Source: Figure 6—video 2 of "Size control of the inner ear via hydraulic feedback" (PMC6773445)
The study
The authors combine live confocal imaging, physical modelling, pressure measurement and perturbations to ask how the otic vesicle, the closed epithelium that becomes the inner ear, reaches its size and shape.

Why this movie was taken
It is part of the description of where actomyosin is found in otic tissue during unperturbed development; a companion movie shows F-actin. The embryo is Tg(actb2:myl12.1-eGFP), in which a myosin light chain fused to eGFP reports myosin II (shown in grey; single channel, single panel). No drug or puncture is mentioned. It is a 2D time-lapse, one frame every 2 min, 0.2 µm sampling. The printed clock runs from 13:00 to 25:58, apparently hours:minutes post-fertilization; the caption states 12 to 32 hpf, so the exact range is uncertain. Scale bar 20 µm. The paper places the otic vesicle between hindbrain and ectoderm, but nothing is labelled in the frames. The straight-edged black corners are probably image borders.

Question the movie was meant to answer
Where is myosin II within the cells and across the otic tissue, and does its distribution change over time?

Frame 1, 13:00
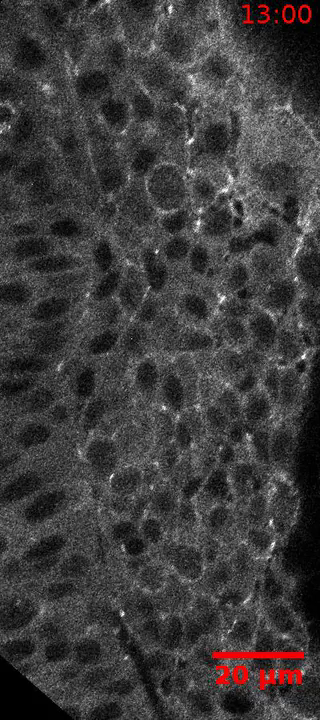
The field probably captures otic tissue before it becomes a hollow vesicle: hindbrain neuroepithelium lies on one side, with elongated nuclei stacked across its width, and more rounded, less ordered cells fill the space between it and the thin ectoderm at the embryo's edge. In zebrafish, otic precursors condense into a placode, polarize and open a lumen, which then swells as fluid enters. Myosin II pulls on actin filaments, so where it gathers at the cortex it can raise tension, shape cells and resist the pressure of a filling lumen. The Myl12.1-eGFP reporter shows where that motor accumulates, though not directly how much force it makes; the movie asks whether its location changes as the ear forms undisturbed.

At this point myosin II has no continuous tissue-scale pattern. Most of it is diffuse in the cytoplasm and excluded from the dark nuclei, with weak enrichment at cell borders. Short, bright accumulations sit at scattered cell contacts and along parts of the outer, ectodermal side. One large round cell carries myosin around its whole cortex, probably because it is rounding for mitosis. I see no clear lumen or shared apical myosin belt, consistent with a placode that has not yet organized around a cavity.

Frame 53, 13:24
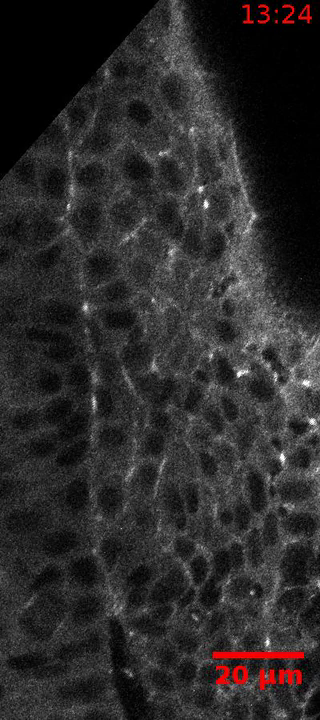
Myosin II is now concentrated along a tissue boundary. A thin, nearly continuous line with bright foci runs along the side of the hindbrain, between its stacked nuclei and the neighbouring tissue, down to the dark cleft. Only fragments were visible at 13:00; the line is clearer by 13:12–13:16 and persists. This is probably the basal face of the neuroepithelium, where actomyosin could keep the interface straight and stiff. The embryo also shifts through the imaging plane, so a better-cut interface could explain some or all of the gain, rather than new recruitment.

Lateral to this line, a few short myosin streaks now lie along aligned cell borders, perhaps an early sign of epithelial order, though I still see no lumen or apical belt. Rounded cells with cortical myosin appear at different sites, consistent with mitotic rounding, but I cannot follow one through division. At the embryo's surface, a bright junction-like point probably marks contact between covering cells.

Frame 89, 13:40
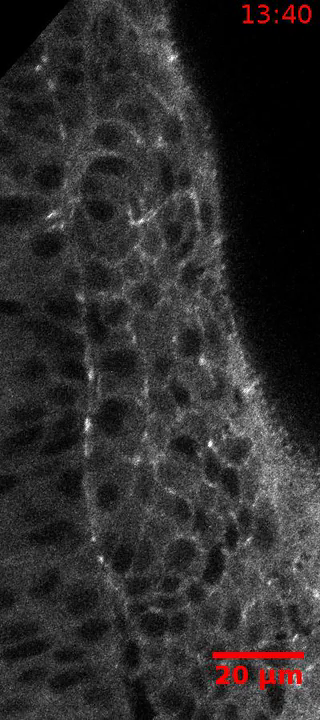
The otic cells next to the hindbrain now look more like an epithelium. A single file of cells lines the myosin-rich hindbrain boundary, and myosin II forms a broken row of foci along the file's far side, roughly one cell length away. This may be an early apical side: in zebrafish, the otic lumen opens between polarized cell layers, without deep invagination. The row fluctuates between frames and no cavity is visible, so polarity remains a guess.

Toward one end, curved cell borders outline a rounded cell group. Inside it, faint contacts at 13:34 give way to a bright, branched myosin streak by 13:38–13:40, perhaps where several cells pull on shared junctions. The tissue is still drifting through the section, which could have brought this junction into view.

The hindbrain boundary keeps its myosin throughout, making it the most stable accumulation so far. At the surface, the bright point sometimes extends into a line, supporting a border between covering cells cut obliquely.

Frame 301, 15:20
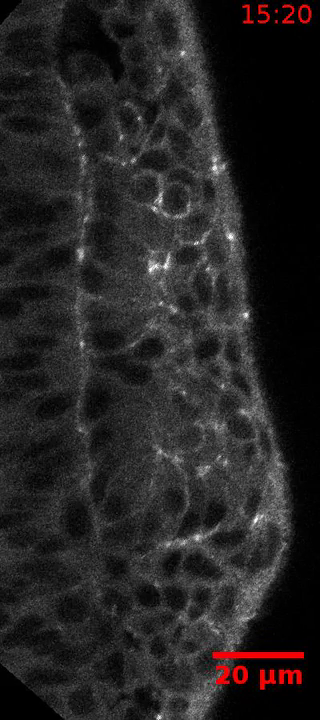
The otic cells are now building epithelial polarity, with myosin II gathering where cell tips converge inside the tissue. A branched focus lies within the placode at 13:56. By 14:46 and 15:02, elongated cells fan around a star-like focus toward one end, as in a rosette. At 15:20 two main clusters stand apart along the placode's length, each facing tall cells that reach to the hindbrain boundary. These are probably apical sites, where myosin could pull cell tips together. In zebrafish, lumens first open near the two ends of the placode, so these may mark future openings, but I see no cavity yet. This strengthens the earlier guess of polarity, though drift through the section means the foci may not be the same ones.

Myosin persists along the hindbrain boundary and curves around the rosette's end by 14:46, perhaps outlining the basal side of the placode. Rounded cells with cortical myosin, such as the pair at 14:14, suggest continuing divisions.

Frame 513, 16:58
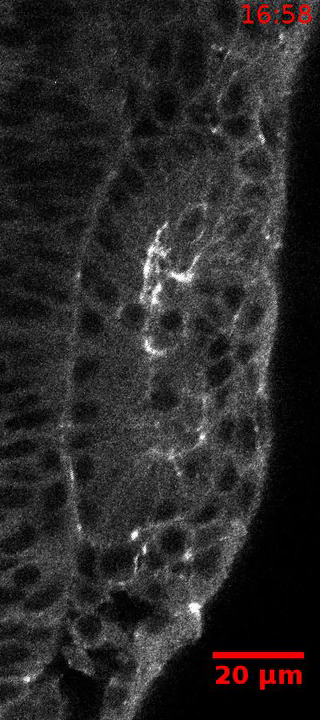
The otic placode is now a polarized epithelium, with myosin II concentrated where cell apices meet at two sites inside it. From 15:36 to 16:08 both clusters brighten and become compact, and by 16:26 cell borders radiate from the second like spokes. Nuclei line the hindbrain side, while the apical ends reach inward to the myosin. This strongly supports the earlier polarity guess, since both clusters recur despite drift.

At the first site, myosin forms a small loop by 16:08 that is a narrow slit by 16:28–16:42, with a dark centre. It may be junctional myosin framing a just-opening lumen, or the outline of one cell apex; at 16:58 it looks branched again, so opening is unproven. The second cluster is weaker by then, perhaps because the section moved off it.

The apical contact also seems to be extending along the midline. A separate myosin patch lies about 12 µm beyond the first site at 16:42, and by 16:54–16:58 a thin line links the two. Its tip hooks around a cell whose nucleus is still dark, so the hook is probably the end of the apical contact rather than the cortex of a dividing cell. Rounded cells with myosin cortices do lie between midline and ectoderm at 16:46–16:54, consistent with divisions. Fainter basal myosin persists as the placode's ends round off.

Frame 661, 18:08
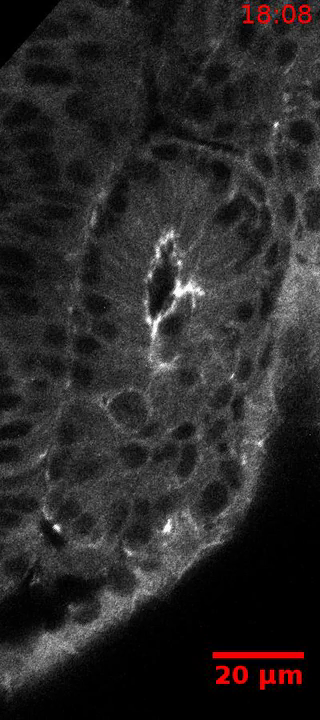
The otic placode has become a hollow vesicle: a lumen has opened at the first apical site, and myosin II lines it. By 17:08–17:12 the earlier branched cluster frames a narrow dark slit, which persists in every later view and is wider by 17:56–18:08, roughly 5 µm across. This settles the earlier doubt about opening. Fluid entry probably pushes the apices apart while apical actomyosin holds them under tension, though widening could partly reflect a shifted section. Two myosin-rich extensions stay closed, one toward the ectoderm and one along the midline; these are probably apical contacts not yet separated. I see no second lumen in this plane.

Cells continue to divide at the midline. Just beyond the midline extension, a round cell at 17:04–17:08 shows two myosin streaks on opposite flanks at 17:12, and smaller nuclei lie there at 17:14, consistent with a cleavage furrow. Another large round cell near this site at 18:08 is probably mitotic.

Cells radiate around the cavity with nuclei near their basal ends. Basal myosin outlines one rounded end and forms a bright line or string of foci at the other: it is clear at 17:26–17:36, faint by 17:48, bright again at 17:56 and lost at 17:58 as the tissue shifts by several micrometres. Its comings and goings are therefore probably sectional, not assembly and disassembly.

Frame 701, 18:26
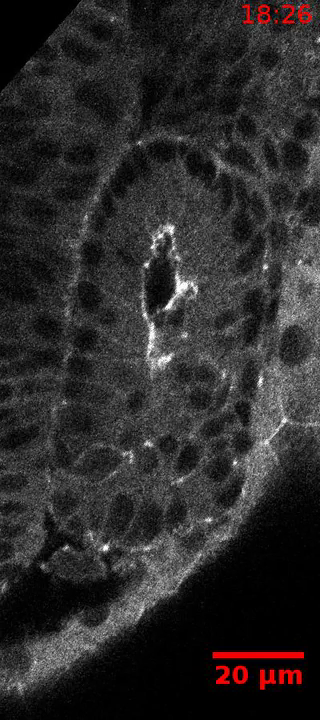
The otic epithelium keeps dividing while its lumen holds nearly steady. The large round cell beyond the midline extension completes mitosis: it is still round at 18:12, and at 18:14 a bright myosin band sits exactly between two dark nuclei, as expected of a cytokinetic furrow drawn in between daughters. The band fades by 18:18–18:20, leaving the two small nuclei side by side. The whole change takes only a few minutes.

More cells round up deeper in the same end. One with a smooth myosin cortex is clear at 18:18–18:22, and an elongated neighbour gains its own myosin outline by 18:22. At 18:26 the first has lost its clear cortex and bright foci lie nearby, perhaps late cytokinesis or a shift in section, while the neighbour is still outlined.

Apical myosin still frames the cavity, and both extensions remain closed, so any lumen growth is too slow to read over 18 minutes. Nuclei now line up more evenly along the basal side at the lumen-bearing end.

The basal foci at the other end return by 18:18, supporting the view that their earlier loss was sectional. A streak facing the ectoderm at 18:14 becomes a compact spot, then fades; brief basal contraction is possible, but drift could do this too.

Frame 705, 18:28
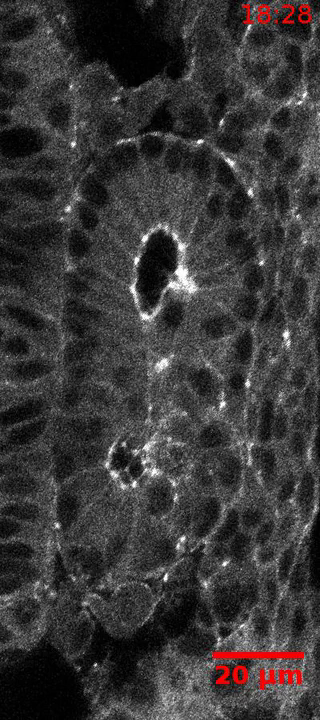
The otic vesicle now shows two apical cavities, consistent with lumens opening separately near its two ends. This view cannot be read as two minutes of growth: the surrounding tissue and the embryo's edge change abruptly, so the section was reset, or perhaps another embryo begins here.

The larger lumen, about 8 by 17 µm, has a nearly continuous myosin II lining and one dense cluster on its ectodermal side, probably where several apices still converge. Toward the other end, myosin foci ring a smaller cavity, roughly 6 µm across, and cross its dark interior. These may be apical contacts not yet separated, or junctions of the apical surface cut at a grazing angle.

Between them, a faint midline with one bright spot suggests apposed apices that have not parted, so the cavities look separate here, though they could connect at another depth. Basal myosin still outlines the vesicle, in discrete foci around the larger lumen's end.

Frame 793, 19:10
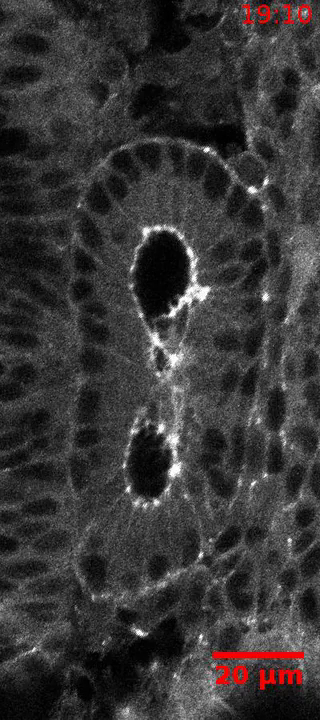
The otic lumens are inflating, and myosin II keeps lining them as they grow. The larger cavity stays about 18–20 µm long but widens to roughly 13 µm, becoming rounder. This probably reflects fluid entry pushing the apices outward against a contractile lining, although drift between planes affects the measured width.

A cell in the ectodermal wall divides against the larger lumen. It rounds up at 18:46–18:52 with a faint myosin cortex, is notched at 18:56 by a bright myosin streak on its basal side, and by 19:00 two smaller cells lie side by side along the lumen. The furrow therefore probably cuts from the basal side toward the apical surface, which would keep both daughters in contact with the cavity.

The second cavity appears open at 18:36, crossed by a myosin mesh from about 18:46 to 19:02, then open again at 19:10. That mesh is probably the apical surface cut at a grazing angle, with myosin-rich cell borders surrounding fluid-filled hollows.

A myosin-rich midline links the cavities at 18:36 and partly leaves the plane later. By 19:10 it frames a small dark pocket beside the larger lumen, perhaps the apposed apices starting to part, but I cannot yet see the lumens join. Basal myosin remains a thinner outline than the apical lining.

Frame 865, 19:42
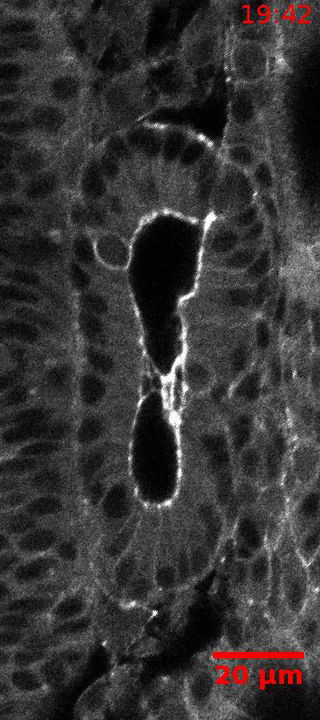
The otic lumens are lengthening toward each other along the midline as apposed apices part. The small pocket seen at 19:10 is still partitioned by myosin II at 19:14. It nearly meets the larger lumen by 19:20, with myosin strands crossing the join, and opens clearly into it by 19:32. This supports the earlier idea of separating apices. The larger lumen now extends about 35 µm and the second about 25 µm, both gaining more length than width. Fluid pressure probably opens apical contacts along the midline, though drift exaggerates or hides some growth. A myosin-rich mesh a few micrometres long still divides the cavities in this plane.

The dense ectodermal cluster becomes a short spur, then a corner in a thinner, smoother lining, probably as gathered apices spread. Another myosin-rich corner appears farther along from 19:32, so local folds persist.

On the hindbrain side, a round cell about 9 µm across touches the lumen at 19:36–19:38. At 19:42 its outline has shrunk to about 7.5 µm and myosin has brightened into a cup that opens onto the lumen. This is probably a contractile ring seen nearly face-on as cytokinesis begins, although daughters are not visible yet.

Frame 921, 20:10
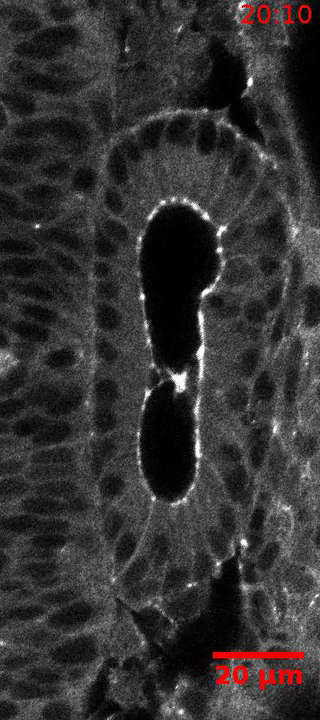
The two otic lumens are close to joining, and probably already connect around the ectodermal side of the partition. From 19:46 to 20:06 a myosin-II-framed pocket within the mesh slowly widens into a spindle. By 20:08–20:10 the strands end in a dense myosin clump still tethered to the hindbrain-side wall, with a dark gap separating it from the ectodermal lining. Apposed apices have probably parted there, leaving a last contact whose myosin gathers as it retracts. The whole section shifts in the same step, however, so a different depth could create the gap.

The lumens still expand: up to 20:06 the larger gains about 14% in section area and the second about 30%, though each widens by only about 1 µm. Their lining becomes more beaded, probably because myosin is concentrated at apical junctions cut in cross-section.

Dividing cells close myosin rings against the lumen. The hindbrain-side ring shrinks from about 7.5 to 3 µm between 19:42 and 19:44 and is then gone. At the ectodermal corner a 10 µm round cell at 19:54–19:56 is replaced by a bright 7 µm ring at 19:58 and a speck on the lining at 20:00. Each ring brightens as it shrinks toward the apex, fitting off-centre cytokinesis that ends at the apical surface. Beside the second lumen, a rounded cell's cortex gives way to a short streak at 20:00, consistent with another division.

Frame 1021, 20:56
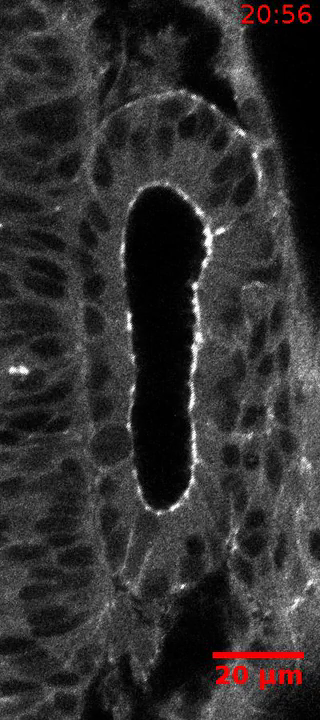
The two otic lumens have merged into one cavity. The gap between the myosin-rich clump and the ectodermal lining persists from 20:10 to 20:24, which supports real parting there. The clump shrinks meanwhile, still held to the hindbrain-side wall by two fine myosin strands at 20:24. At 20:26 clump and strands are gone and both walls are smooth, while the neighbouring nuclei and lining hardly move, so this is a real break completed within one two-minute step rather than drift. The last apical contact probably let go and its myosin retracted into the wall or dispersed; such a sudden release suggests the strands were under tension, though tension is not measured here.

The joined lumen then elongates slightly, to about 72 µm, and its walls become nearly parallel, leaving only a faint waist at the old partition. Myosin II stays apical and beaded, heavier along the ectodermal wall, where a spur reaches between cells at the corner, perhaps a remaining apical fold.

Deep on the ectodermal side, a round cell with cortical myosin at 20:38–20:44 gives way to a bright streak at 20:48, consistent with cytokinesis. Another cell has rounded beside the hindbrain-side wall by 20:56.

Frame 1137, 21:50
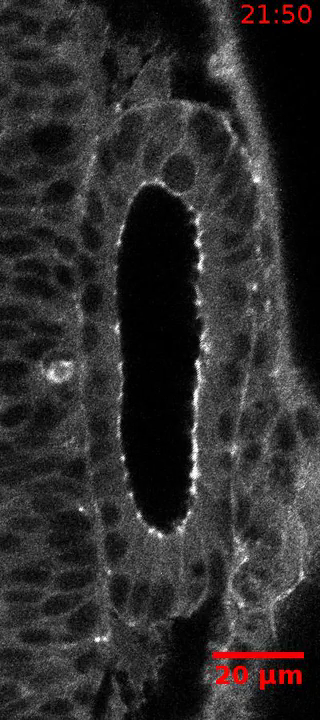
The merged otic lumen is smoothing into a single elongated cavity as its middle fills out. The waist at the old partition widens from about 13 to 17 µm, while length rises only from about 72 to 77 µm. Fluid pressure probably rounds out the narrow part, although drift affects these sizes. The ectodermal spur shortens after 21:04, becomes a sharp corner by 21:32 and is gone at 21:50, fitting a last apical fold opening into the wall. Apical myosin II now forms spaced beads, probably cell junctions, still heavier on the ectodermal side.

Basally, a long myosin line separates the ectodermal wall from overlying cells by 21:40–21:50, perhaps a maturing tissue boundary or a better-cut one.

The cell rounded beside the hindbrain-side wall at 20:56–21:04 is gone by 21:14, its division unseen; another rounds at the lumen's end by 21:50. In the hindbrain, a small myosin-rich ring recurs for about half an hour, perhaps a dying cell rather than a dividing one.

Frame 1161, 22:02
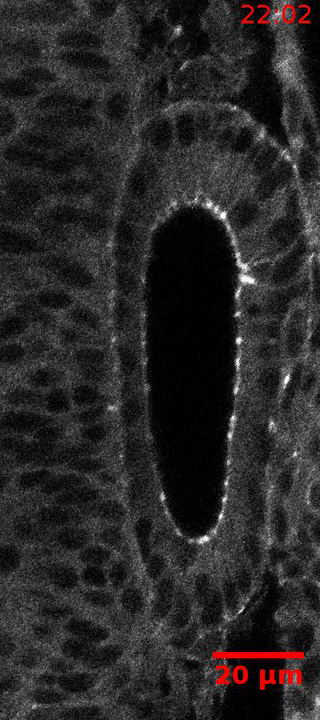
A dividing cell in the otic wall has completed cytokinesis against the lumen within a few minutes. It is round with a faint myosin II cortex at 21:50; at 21:52 a smooth, bright myosin ring roughly 7–8 µm across takes its place. By 21:54 the ring is only 3–4 µm wide and lies on the lumen surface, and by 21:56 it has closed to a compact apical patch. This is probably the contractile ring seen nearly face-on, pinching the cell from the basal side toward its apex. The cell simply leaving the section would not explain why the ring shifts apically as it shrinks while its neighbours stay put. Daughters are not resolved, being probably above and below this plane. The cavity barely changes meanwhile. The hindbrain ring becomes a compact clump by 21:58, favouring a dying cell.

At 22:02 the surrounding tissue changes abruptly, so the section was reset or another embryo begins; the lumen's roughly 20 µm width is not sudden growth. Here the hindbrain-side wall is thin and one end is tall, with basal nuclei; in zebrafish, the first sensory patches are the anterior and posterior maculae [PMC5243114]. A dense apical myosin clump on the ectodermal side sits where cell borders converge, probably narrowed apices or a small fold, not necessarily the earlier spur returning.

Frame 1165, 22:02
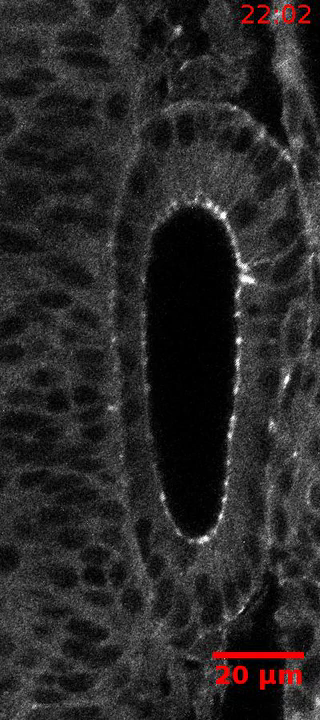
The otic vesicle shows no change here, because no developmental time has passed: the clock still reads 22:02 and even the fine grain of the myosin II signal is the same, so this is a repeated image. It therefore cannot show that the lumen or its lining is stable, and it neither supports nor weakens the view that the section was reset, or the embryo changed, at 22:02.

The arrangement at this moment stands as described: myosin II is strongest as apical beads around the lumen, probably at cell junctions, with the dense clump on the ectodermal side and a fainter basal outline. Whether that clump is a lasting fold or a brief contraction of a few apices needs later time points.

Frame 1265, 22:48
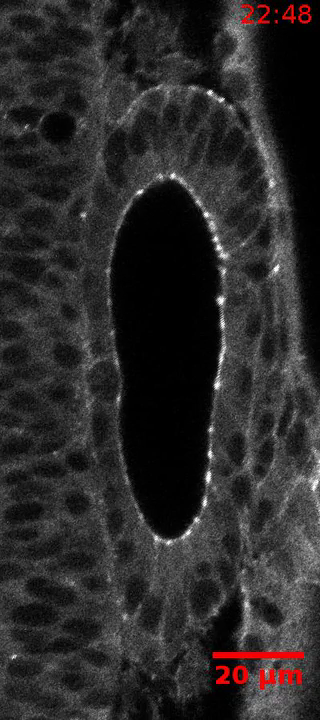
The otic lumen is inflating steadily, from about 74 by 20 µm at 22:02 to about 80 by 25 µm at 22:48. Most of the widening comes by 22:34, and the myosin-lined cavity stays smooth. Continued fluid entry is the probable cause, though drift through the section adds error.

Apical myosin II is rearranging on the ectodermal side. The dense clump shrinks to a bright corner, while a second branch appears nearer the tall end at 22:18 and grows to about 5 µm between cells by 22:34. A thick, nearly continuous myosin line joins the two corners until 22:42; by 22:48 only spaced beads remain. These are probably folds or briefly narrowed apices smoothing as the wall spreads, which answers the earlier question: the clump was not lasting. A changing section could also shorten the branch.

At 22:48 a round cell with a faint myosin cortex spans the thin hindbrain-side wall and slightly dents the lumen, probably entering mitosis.

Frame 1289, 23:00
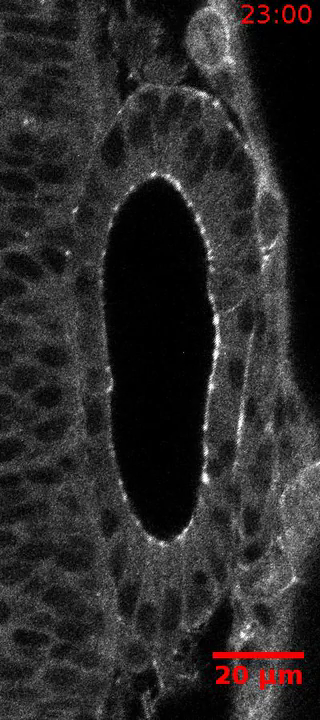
The cell rounded in the thin hindbrain-side wall is completing cytokinesis at the lumen. It keeps a smooth, faint myosin II cortex and dents the lumen through 22:54. At 22:56 its outline is smaller and myosin brightens along the edge facing the lumen; by 22:58 only a small bright loop bulges into the cavity, and at 23:00 the loop has narrowed further. This repeats the sequence at 21:52–21:56, so it is probably another contractile ring closing toward the apical surface, though the daughters are not clear.

On the ectodermal side, a cell beside the lumen becomes broad and lacks a clear dark nucleus by 22:58, with a curved myosin border sharpening along its edge at 23:00. It may be entering mitosis. Myosin also strengthens along the basal boundary facing the overlying cells, and surface cells bulge into view. Hindbrain nuclei change too, so a shifted section may explain both.

The lumen stays about 80 by 25 µm, so the wall accommodates these shape changes without measurable inflation over 12 minutes.

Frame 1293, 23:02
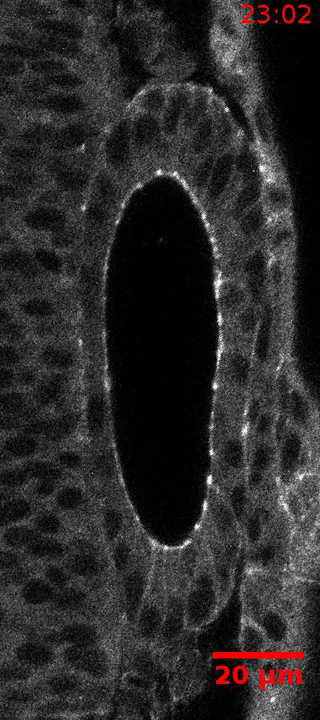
The otic vesicle appears at a different depth here, so this step shows how myosin II is arranged rather than two minutes of development. Hindbrain nuclei, overlying surface cells and basal borders all change at once, while the vesicle's outline and the gap beyond its ectodermal end still match, suggesting a refocused section of the same embryo. The lumen, about 82 by 25 µm, is not measurably larger.

The new plane supports the earlier pattern. Apical myosin II again forms junction-like beads, heavier on the ectodermal side and finer along the thin hindbrain-side wall, so that asymmetry is probably a tissue property rather than one section's accident. At the far end, tall cells now show myosin along their lateral borders and rounded basal edge, more weakly than at the apex.

On the hindbrain side, the loop on the lumen surface is now a compact myosin patch at the same place, as expected if a cytokinetic ring has nearly closed. On the ectodermal side, the broad cell is no longer recognizable; a dense apical stretch with a short spur between cells lies where it was. That could be a remnant of its division or a narrowed apex, and the change of depth prevents choosing.

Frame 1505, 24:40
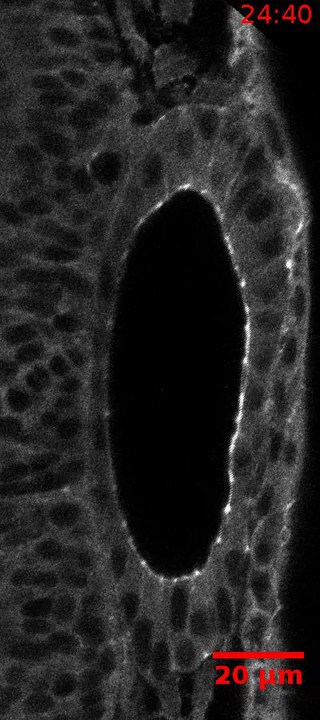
The otic lumen keeps inflating, now mainly sideways. It widens fairly gradually from about 25 µm to roughly 31 µm across the 98 minutes, while length rises only from about 82 to 85 µm. Fluid entry probably drives this, although the section drifts, most noticeably after 24:08.

The wall responds unevenly. The hindbrain-side epithelium thins from about 5 to 4 µm, and its apical myosin II fades by about a third relative to the hindbrain signal, mostly after 23:48. Over the same time the ectodermal side keeps bright, closely spaced beads and does not weaken. The thin side may be stretching more, diluting its junctional myosin, but uneven focus could contribute. At both ends cells stay tall, with nuclei in a basal row by 24:08, supporting the idea of prospective sensory patches.

Division continues at the lumen's corner: a cell rounds up at 24:22–24:26, its nuclear shadow becoming pale and its apical myosin thick. At 24:28 a small myosin ring sits at its apex with a nucleus just beneath, and by 24:30 the ring has closed. This is probably cytokinesis finishing at the apical surface. The hindbrain's round cell has a dark interior, so it is less likely mitotic and may be dying.

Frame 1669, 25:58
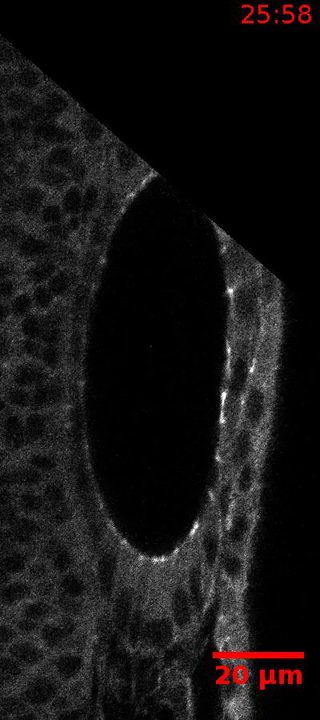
The otic lumen has nearly stopped widening, staying at about 31–32 µm with its length near 85 µm until 25:46, after which the image border cuts off one end. Fluid entry has probably slowed, or growth now continues out of this plane.

The ectodermal side still changes. Tissue between lumen and embryo surface thins from about 17 to 13 µm around its lower half. Its apical myosin II does not fall uniformly: relative to the hindbrain signal, the middle stretch loses about a quarter by 25:46, while the lower half is no weaker than at 24:40. By 25:58 the beads look sparser. As the wall spreads, its junctions may move apart and dilute their myosin. However, the whole signal dims and hindbrain nuclei change with drift, so loss of motor is unproven.

Cells keep dividing at the lumen. At one end a cell is round at 24:48–24:52; at 24:54 a triangular myosin structure with a small dark hole sits at the apex between two small nuclei, and by 24:56 it is gone, fitting a cytokinetic ring closing apically. A second small ring appears at the same end's ectodermal corner at 25:04. The hindbrain's round cell keeps its dark interior, undivided, through 25:32, further weakening mitosis as an explanation.

